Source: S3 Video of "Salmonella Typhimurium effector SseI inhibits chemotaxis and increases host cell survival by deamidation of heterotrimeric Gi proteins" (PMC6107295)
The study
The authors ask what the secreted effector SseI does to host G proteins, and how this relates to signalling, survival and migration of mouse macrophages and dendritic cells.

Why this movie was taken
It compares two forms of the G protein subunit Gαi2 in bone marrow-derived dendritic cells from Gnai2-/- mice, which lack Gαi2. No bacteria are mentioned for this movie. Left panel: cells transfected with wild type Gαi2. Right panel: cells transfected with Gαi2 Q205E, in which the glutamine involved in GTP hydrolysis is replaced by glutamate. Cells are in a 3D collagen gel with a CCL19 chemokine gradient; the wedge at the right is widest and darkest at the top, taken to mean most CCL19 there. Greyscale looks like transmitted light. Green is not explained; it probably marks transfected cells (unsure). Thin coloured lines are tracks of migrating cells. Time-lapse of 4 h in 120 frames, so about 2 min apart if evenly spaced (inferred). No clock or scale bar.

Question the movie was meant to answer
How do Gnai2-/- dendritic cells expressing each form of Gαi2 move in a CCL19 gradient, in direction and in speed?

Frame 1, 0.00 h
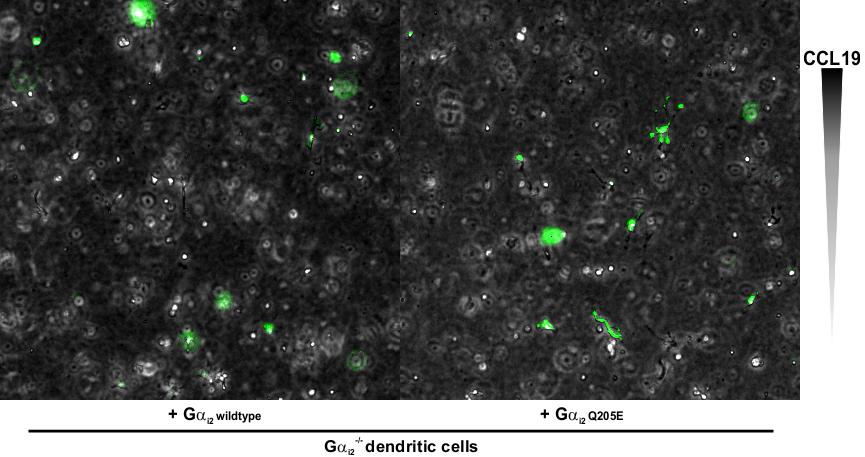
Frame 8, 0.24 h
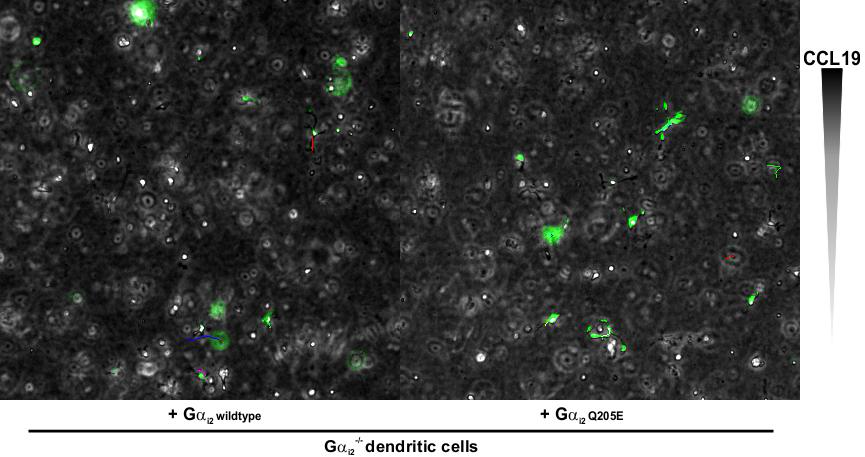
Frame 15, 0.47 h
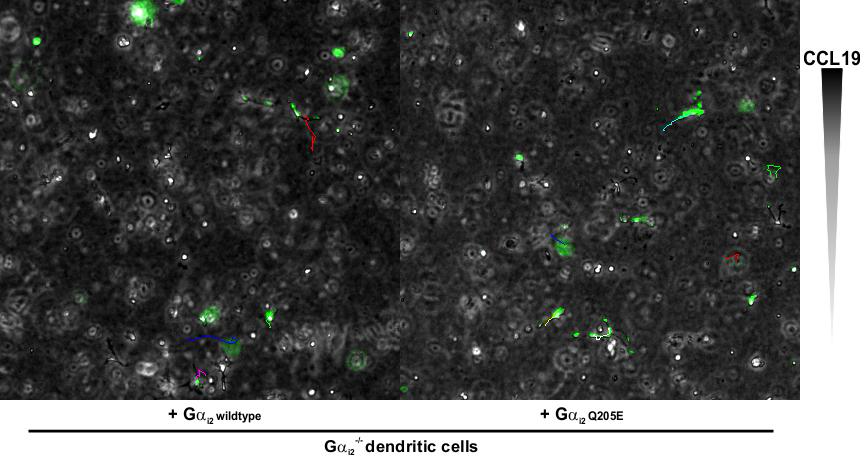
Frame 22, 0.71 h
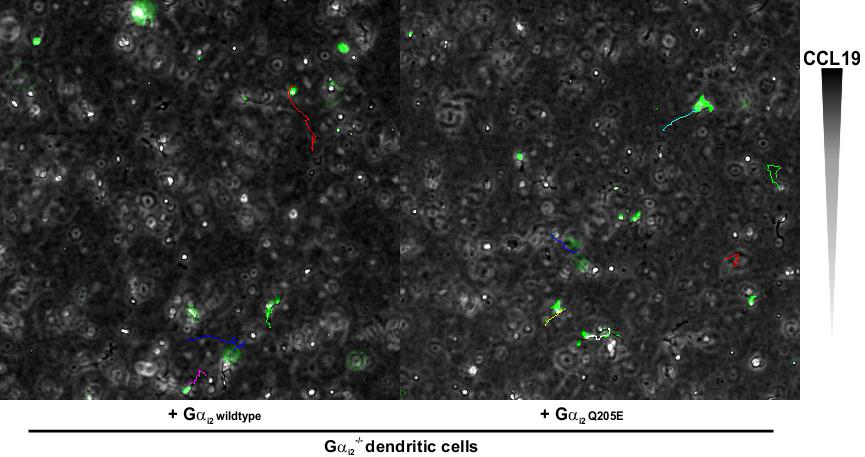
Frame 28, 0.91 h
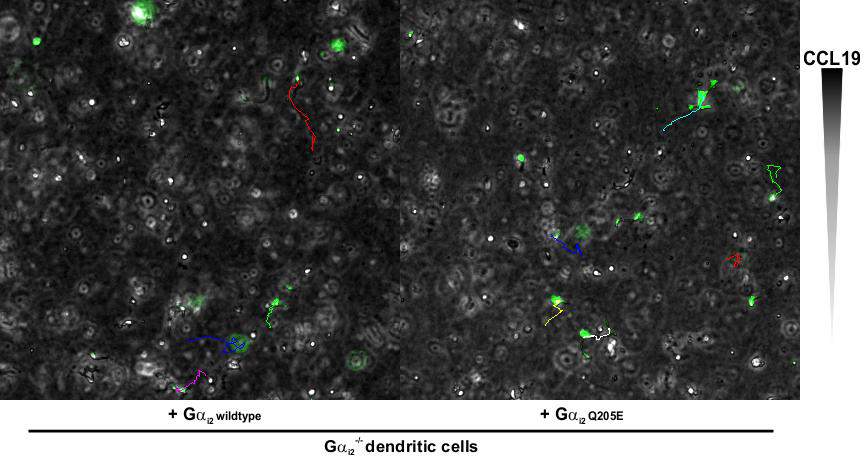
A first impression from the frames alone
An unmarked cell, presumably lacking Gαi2, seems to climb early. Seen: a thin unmarked profile with bright spots changes shape from frame to frame and appears at successively higher-CCL19 positions from 0 to 0.77 h, while nearby bright particles stay fixed. During this time the marked wild-type cells still have mixed headings. Inference: if this is one cell and if unmarked means untransfected, a Gnai2-/- cell can move up-gradient, perhaps through Gαi3. The rescue would then be measured against a baseline that is not zero. Identity is uncertain because several similar profiles lie nearby.

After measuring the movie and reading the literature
Unmarked knockout cells climb the chemokine gradient too
Unmarked dendritic cells, presumed to lack the G protein Gαi2, mostly move toward CCL19 in both panels; the 'one' climbing cell is really two, and the paper already plots such leftover chemotaxis.

The first reader saw one unmarked profile rise toward CCL19 and asked whether cells without Gαi2 can still climb. What could not be tested comes first: the movie has no transgene stain, no mock panel, no chamber without CCL19, and no test of Gαi3.

The profile is real but is two cells. One trails the dark upright line; a brighter one to its left dips, then climbs. They touch around frames 16-29 and part again, and by frame 61 both are far up-gradient. Which is which after contact cannot be told; the pair climbed about 117 of 397 px. Drift was at most half a pixel and no green was found on them where measured. Automatic following lost two of the four path segments, so those rest on hand-seeded positions.

As a group, unmarked cells go up: 86 of 90 displaced tracks in the wild type panel and 40 of 48 in the Q205E panel, with left and right about even. These are fragments. Counting only tracks alive at one frame and away from colour gives 14 of 14 in both panels at frame 60. Shuffling and link-free correlation agree. Late in the Q205E panel the bias fades to 9 of 12 at frame 100. Unmarked cells in both other movies also climb, as expected.

That these cells lack Gαi2 is inferred. Two facts count against a simple reading: the unmarked index in the wild type panel, 0.48, exceeds the paper's knockout means, and it is no lower than in the 9 marked tracks, 0.41. Track selection or weak transgene expression may explain this. Hidden expression does not easily explain the Q205E panel, since Q205E lowers directed movement.

The paper already contains the point. Uninfected Gnai2-/- cells have an index of about 0.27 (Fig 6A) and mock-transfected ones about 0.2, against about 0.34 with wild type Gαi2 and 0.07 with Q205E (Fig 6D). The rescue was compared with a measured non-zero baseline and called partial, and Gαi3 substitution is suggested. In B cells, residual responses without Gαi2 vanish when Gαi3 is also lost.

One loose end: bystanders are less directed beside Q205E, active SseI or wt-Salmonella in 3 of 3 movies, but the difference depends on settings in two and rests on one chamber each. Overall this is an ordinary, already plotted result, with the first reader's single cell corrected to two.

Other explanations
1. Different cells stitched into one: true of the first reader's profile (2 cells), but both climb and the group is biased, 86/90 and 40/48 up; 5% as full explanation. 2. Drift or flow: at most 0.5 px, static particles, shape change; under 2%. 3. Tracker bias toward up: no sideways bias and near-empty shuffled nulls in the main movie; but no true no-gradient control exists, shuffled S1 still gave 21 and 17 tracks (8 and 4 up), and the weak-chemotaxis case, marked wild type SseI cells, came out 23 of 34 up with index 0.14, not zero; 3%. 4. Undetected transgene: the overlay is exactly zero outside green, so weak expression cannot be tested. In the wild type panel it could contribute; in Q205E it should lower the bias, yet 30 of 35 colour-distant tracks go up; 15% as main cause. 5. Edges of marked cells counted as unmarked: bias survives the distance filter, 57/58 and 30/35 up; 2%.

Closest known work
PMC6107295 (source, opened): same cells, gel and chemokine; plots non-zero chemotaxis of uninfected and mock Gnai2-/- cells and suggests Gαi3 partly substitutes. Only left as new: counting the unmarked bystanders in the movie, which adds no new biology. PMC3747273 (opened by passages): Gnai2-deficient B cells lose 70-90% of chemokine responses, including CCL19, and Gnai2/Gnai3 double knockouts are refractory; B cells in transwells, not dendritic cells in collagen. PMC8202015, PMC9395945 and PMC9234131 (not opened, abstract openings only): RGS-insensitive Gαi2 in neutrophils, and dendritic cells in CCR7-ligand gradients.

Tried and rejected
Link distance 5 px: too few tracks, mostly up. Marked versus unmarked comparison: only 9 and 12 displaced green tracks (8 and 8 up, index 0.41 and 0.20), different detector, so no test of rescue. Early-only effect: rejected in the wild type panel (36/43, 17/18, 19/19, 9/9 up by start quarter); in Q205E the bias is early (29/33, 11/13) and fades (9/14, 2/4). Automatic following of cell A and the upper cell: failed, not used. Between-panel difference as biology: rejected as a conclusion.

